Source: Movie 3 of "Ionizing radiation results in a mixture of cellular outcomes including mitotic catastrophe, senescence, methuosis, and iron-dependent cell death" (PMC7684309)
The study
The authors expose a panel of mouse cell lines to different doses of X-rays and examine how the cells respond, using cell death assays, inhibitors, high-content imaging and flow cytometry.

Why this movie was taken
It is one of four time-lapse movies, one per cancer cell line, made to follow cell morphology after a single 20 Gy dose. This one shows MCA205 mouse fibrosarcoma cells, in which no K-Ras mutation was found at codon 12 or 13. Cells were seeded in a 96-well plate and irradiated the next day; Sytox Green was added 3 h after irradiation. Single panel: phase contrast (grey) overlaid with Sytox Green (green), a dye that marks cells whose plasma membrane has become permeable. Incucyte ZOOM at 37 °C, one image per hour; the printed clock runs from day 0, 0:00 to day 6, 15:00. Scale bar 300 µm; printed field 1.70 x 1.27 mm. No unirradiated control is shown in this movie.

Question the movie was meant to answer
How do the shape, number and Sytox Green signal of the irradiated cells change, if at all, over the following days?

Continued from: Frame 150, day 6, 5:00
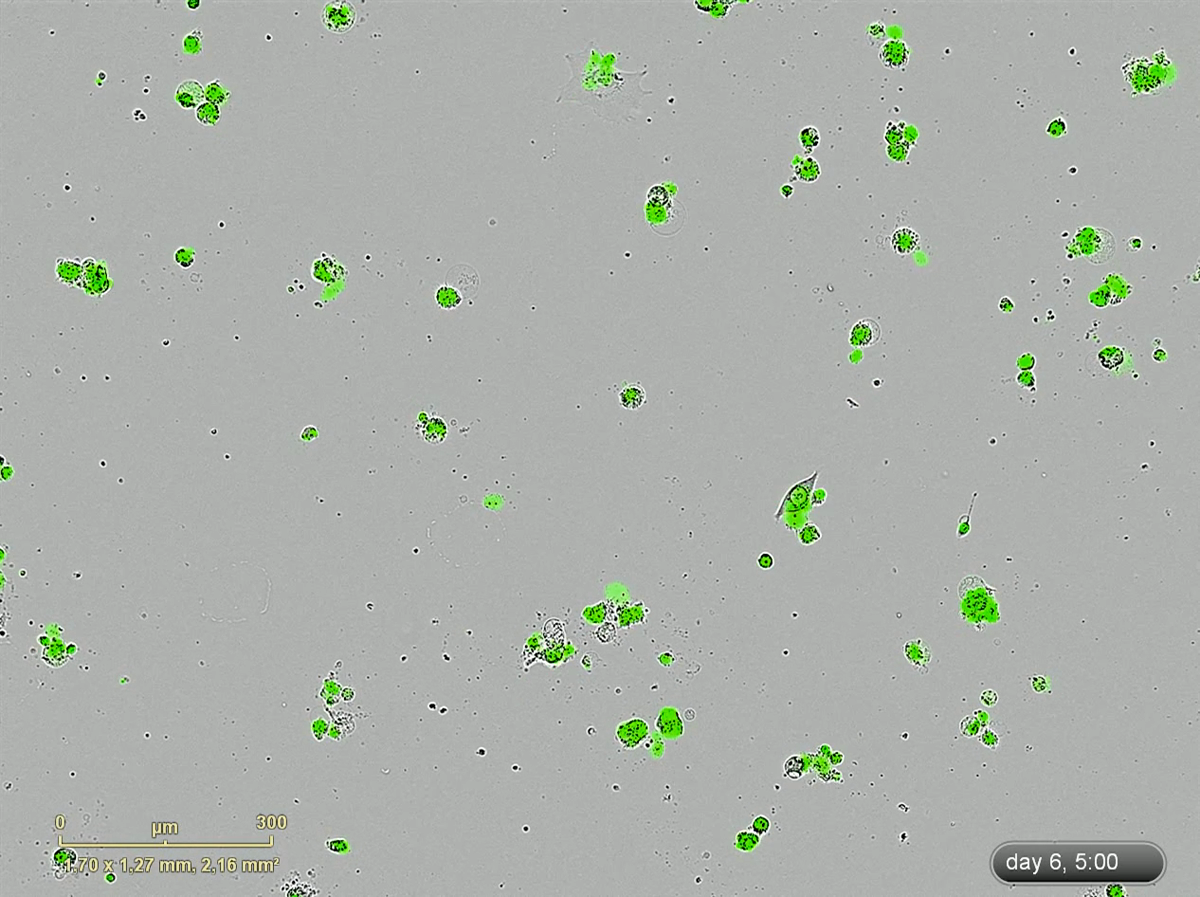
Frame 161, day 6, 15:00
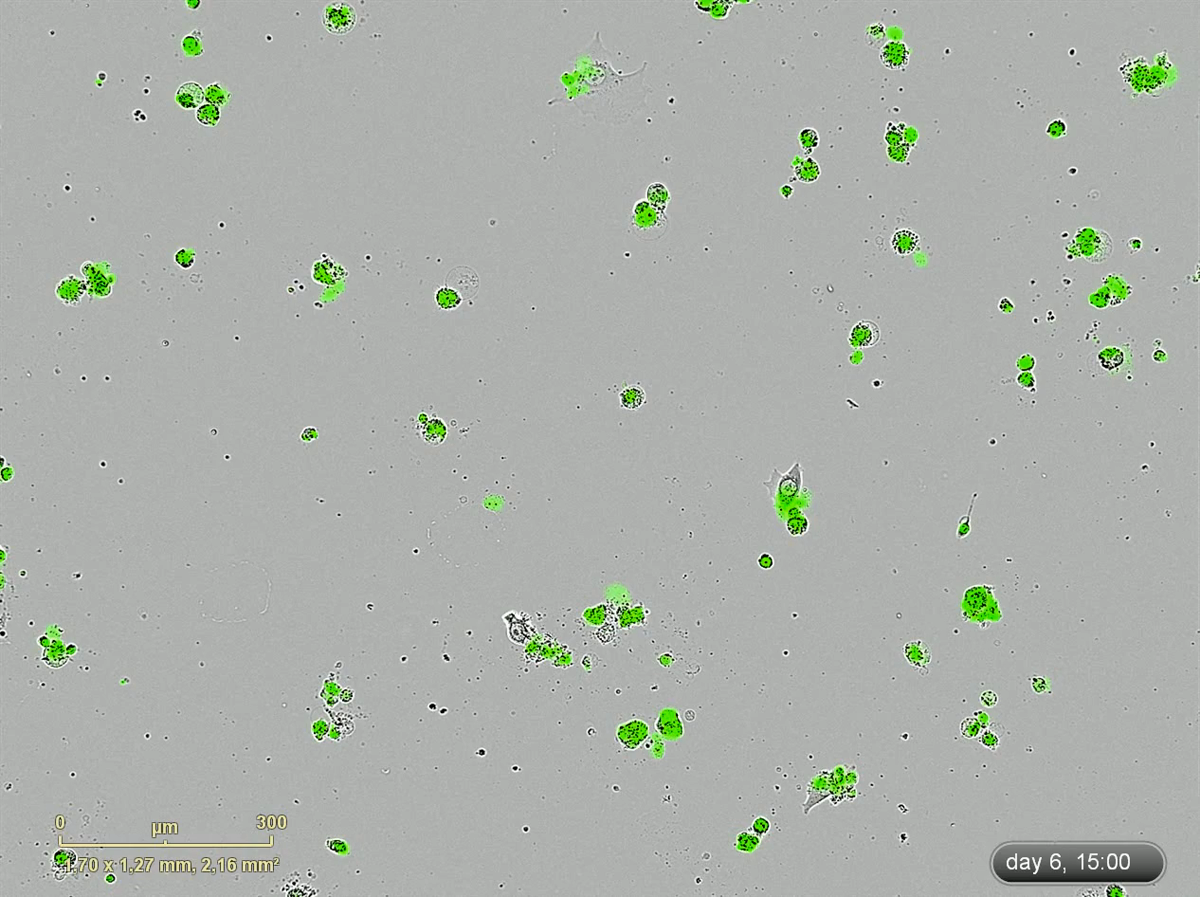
The few MCA205 survivors still adhere and remodel their cytoskeletons more than six days after 20 Gy, but they do not repopulate the field. At lower right, the dark sphere among corpses puts out a pointed lamella by 14:00, so its rounding, whose fate I left open, was reversible. The central cell rounds by 7:00, then spreads again from 9:00. In the lower cluster, a granular, largely unstained cell pulls away from stained bodies and ends angular, so it is probably alive too.

In the broad cell near the top, corpses shift to one side and expose a nucleus without obvious Sytox, strengthening the case that the dye marks cargo. At left, the corpse cluster still rearranges from hour to hour around a rounded profile with clear blebs; whether that cell is alive or failing cannot be told under so much attached dye.

I see no clear division, and the number of stained bodies has been flat for more than a day at about 80. Over the movie, early and delayed divisions, many of them apparently failed, and enlargement gave way to asynchronous, often apoptosis-like death. Lasting arrest probably explains these survivors, but attributing the decline to radiation still needs the missing control.

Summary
MCA205 cells absorb a 20 Gy dose without losing motility at once, but most die days later. Radiation damage normally triggers checkpoint arrest; cells may keep growing while arrested, or enter mitosis with damaged chromosomes and then die or slip out undivided. Here, early Sytox-positive bodies (day 0, 0:00) were partly seeding losses. Spindles kept crawling, one division finished by day 0, 4:00 and another at day 1, 10:00. By day 1, 18:00 unstained cells had risen only from about 65 to 80 while the area they covered roughly tripled, so growth outran division. From day 1, 6:00 many cells rounded and blebbed; some divided, but several flattened again undivided, with clusters of small nuclear bodies. Stained bodies stayed near 25 to 30 until about day 2, 0:00, then climbed to about 52 at day 2, 21:00 and about 80 from day 5. Some deaths directly followed a failed mitosis-like rounding, others came from flat, apparently arrested cells, within one hour to more than ten. About a dozen spread cells remained at day 3, 17:00, and about four at day 6, 15:00. Mitotic catastrophe is the likeliest driver, but neither chromosomes nor death pathways were labelled.

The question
The movie answers clearly what changes, but only partly why. Cells are small spindles and stars at day 0, 0:00 and 6:00, and many are broad and flat by day 1, 18:00, some apparently multinucleate. Living cells hold near 80 until day 2, 1:00, then fall to roughly 35 at day 2, 21:00, about a dozen at day 3, 17:00 and about four at day 6, 15:00, while Sytox-positive bodies come to dominate. The rise in Sytox is mainly delayed, after the early handling losses, and levels off by day 5. Sytox can lag behind collapse, some corpses fade or detach, and the dye on several living cells is probably cargo, so the signal is not a simple death count. Without unirradiated cells, radiation cannot be separated from culture effects, and the death pathway remains unproven.

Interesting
1. Living cells gather, drag and exchange Sytox-positive corpses (day 0, 6:00 to day 6, 15:00). The handovers make surface adhesion likely for some; engulfment remains possible. Confocal imaging with a membrane label and pH-sensitive corpse dye, with phosphatidylserine blocked by annexin V, would separate them.

2. Rounding and blebbing are often survivable and can end in division (day 1, 10:00), in regression of two lobes into one cell with about three nuclear bodies (day 2, 4:00), or in about three lobes that die together (day 1, 22:00 to day 2, 1:00). I am confident of these shapes, less so that each was a mitosis; late re-spreading on day 6 may be stress or detachment. H2B and FUCCI reporters imaged every few minutes would distinguish mitosis from interphase rounding.

3. The interval from collapse to Sytox entry varied from an hour or less, amid scattered fragments, to over ten hours, suggesting several death routes; I am moderately sure, given hourly sampling. A live caspase-3/7 reporter, with caspase, RIPK1 or RIPK3 inhibitors and gasdermin E or MLKL knockout, would test this.

